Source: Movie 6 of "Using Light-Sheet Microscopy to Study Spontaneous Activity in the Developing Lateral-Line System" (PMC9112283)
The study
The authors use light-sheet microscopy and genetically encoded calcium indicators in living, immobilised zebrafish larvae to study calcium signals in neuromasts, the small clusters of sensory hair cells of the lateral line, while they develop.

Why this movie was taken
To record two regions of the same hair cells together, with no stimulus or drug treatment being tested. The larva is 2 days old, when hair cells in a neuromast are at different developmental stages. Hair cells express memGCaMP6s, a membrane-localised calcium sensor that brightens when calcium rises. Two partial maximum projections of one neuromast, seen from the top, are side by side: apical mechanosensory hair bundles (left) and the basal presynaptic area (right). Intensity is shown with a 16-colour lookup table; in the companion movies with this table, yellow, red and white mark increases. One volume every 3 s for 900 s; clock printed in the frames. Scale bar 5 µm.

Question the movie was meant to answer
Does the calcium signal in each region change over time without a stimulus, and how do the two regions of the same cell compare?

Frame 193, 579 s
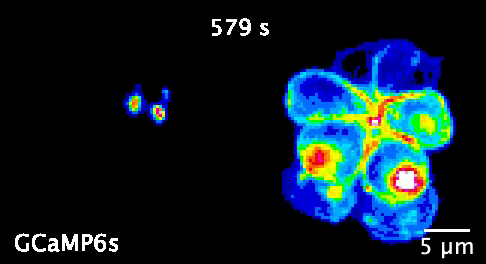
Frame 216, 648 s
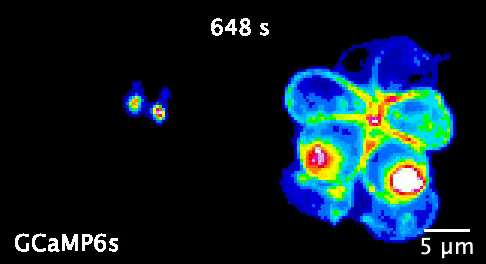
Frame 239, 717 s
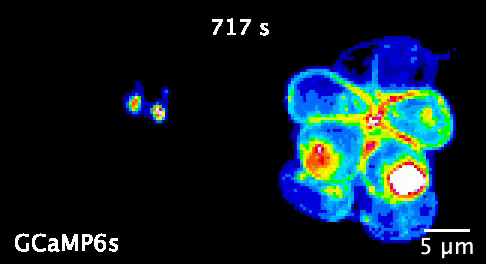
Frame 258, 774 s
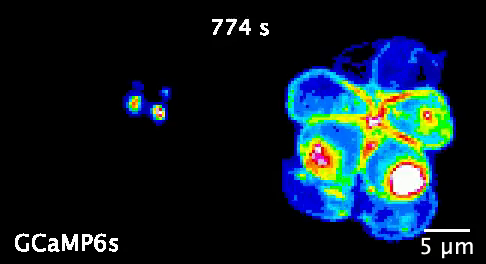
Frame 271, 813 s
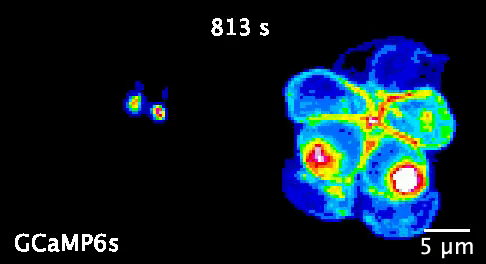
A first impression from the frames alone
Abrupt basal calcium shut-offs in one cell while its bundle holds or brightens slightly. Seen: the first cell's basal core collapses within one 3 s sample at 525, 627 and 759 s, stays low for about 10 s and returns, while the larger bundle does not dim and is slightly raised at 627 and 759 s. The neighbour and the shared membranes do not share the collapses. Inference: the basal signal can be switched off without losing apical calcium. Possible causes are hyperpolarisation closing CaV1.3 (which would also raise the driving force at the bundle), an end to store release, or calcium-dependent channel inactivation. The background expects bundle entry to drive basal entry, and these events run against that order.

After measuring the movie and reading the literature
One hair cell's basal calcium switches off alone
In one young zebrafish hair cell, the strong calcium signal at the base collapsed within 3 seconds on three occasions and stayed low for 9 to 15 seconds, while calcium in the sensory bundle at the other end of the same cell showed no matching fall.

Two limits come first: the cause cannot be tested in this movie, and the count is three collapses in one cell.

In this 2-day-old neuromast, a late-stage hair cell carries a bright calcium patch at its base. At 525, 627 and 759 s the patch collapses between one 3 s sample and the next, stays low for 9-15 s and returns. The first and last are extreme by any measure. The middle one is the third sharpest single step in the core, but only fifth over a wider window. Averaged over the three, the base falls 2.35 levels on a 16-level scale while the larger bundle changes by +0.09, against a null spread of 0.10. At the five other large basal falls tested, the bundle fell every time; at two smaller late ones it did not. No panel moves. At 627 s bundle 2 and cell 4 dip slightly, so that event is less clearly private to the cell. The bundle holding is supported; the bundle brightening is not.

The source paper plots these events. In Figure 4B3 the presynapse trace of HC 1 drops to its floor at the three times while the bundle trace stays flat or rises. This confirms the pairing and removes the worry about colour clipping. The text does not remark on them: it offers HC 1 as 'highly correlated' and keeps uncoupling for younger cells. Both can be true. With the collapses left out, bundle and base remain coupled late in the movie (r 0.45), and the late coupling predicts a bundle fall of 0.35 that is not seen.

The likeliest cause, by inference, is that basal CaV1.3 influx stops while transduction goes on. Removing CaV1.3 removes basal but not bundle activity. A brief hyperpolarisation is the simplest trigger; voltage was not recorded. Efferent inhibition is unlikely, since larvae were injected with alpha-bungarotoxin, which blocks the alpha9 receptor. Inactivation fits two events better than the one at 627 s. A missed fall in transduction is the main remaining rival.

The events do not overturn the paper's order from bundle to base: transduction can be necessary without being sufficient, as silent cells show (Zhang 2018). What is left as new is the timescale, seconds-long switching within one cell. Videos 2 and 5 give no clear repeat and cannot show the bundle. The next step is voltage with calcium at 10 Hz, and a count of such collapses across the authors' 88 paired cells.

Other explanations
1. Transduction fell but was missed in the bundle (about 15%). For: bundle signal dimmed from 8.6 to about 4.7 levels, bundle did not follow smaller basal falls at 675 and 717 s, and was -0.12 at 525 s. Against: predicted fall -0.35 (late slope, events left out) to -0.69 (early slope), observed mean +0.09, null SD 0.10. My first look gave weak late coupling (r 0.12) because it included the events.
2. Calcium-dependent CaV1.3 inactivation (about 10%). For: 525 and 759 s follow bright periods. Against: 627 s followed a low plateau; the brighter 330-370 s period ended gradually.
3. Efferent alpha9/SK inhibition (about 5%). For: it suppresses spontaneous hair-cell release. Against: alpha-bungarotoxin in the heart; synchronous terminals but one cell collapsing; no dip at 23 efferent onsets in 10 cells of Video 5, a weak test because those fish carry the toxin too.
4. End of store release (about 5%). Against: isradipine abolishes the basal signal. I saw no thapsigargin test of it.
5. Movement, focus, display (<5%): zero shift; the authors' own traces show the events.
6. Wrong bundle (<5%): the paper pairs it as HC 1.

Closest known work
Nearest: PMC5895622 (Zhang 2018, opened by passages): bundle calcium and depolarisation without CaV1.3 opening in most mature cells, linked to internal K+. Same dissociation; differs in being evoked and a lasting difference between cells. Left as new: seconds-long, reversible switching within one spontaneously active cell (1 cell, 3 events).
PMC9112283 (source, opened): plots these events, reports bundle-without-base in younger cells and after CaV1.3 block; does not describe shut-offs in a late cell.
PMC6947483 (opened by passages): swim bouts suppress spontaneous glutamate release; efferent, no calcium at bundle and base.
PMC6879205 (opened by passages): spontaneous basal calcium blocked by isradipine; about 25 s per frame in its video.
PMC8545859 (opened by passages): review of efferent alpha9/SK inhibition.
PMC12480455 (opened by passages): spontaneous stereocilia transients, including zebrafish at 2 dpf; no base in passages seen.

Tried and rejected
Movement or frame faults: rejected. 'Bundle brightens' as a firm claim: rejected, single events at 24th, 94th and 79th percentiles. 'Coupling is lost late in the movie': tried and dropped; r 0.12 after 420 s came from the collapses themselves, r 0.45 without them. 'Strictly one cell': narrowed, because bundle 2 and cell 4 dipped at 627 s. Efferent-triggered dips in Video 5: none beyond noise, weak test because of the toxin. Repeat in Video 2: shallower steps in both directions, no clear case. Searches for abrupt spontaneous basal shut-offs surfaced nothing; openly licensed papers only.

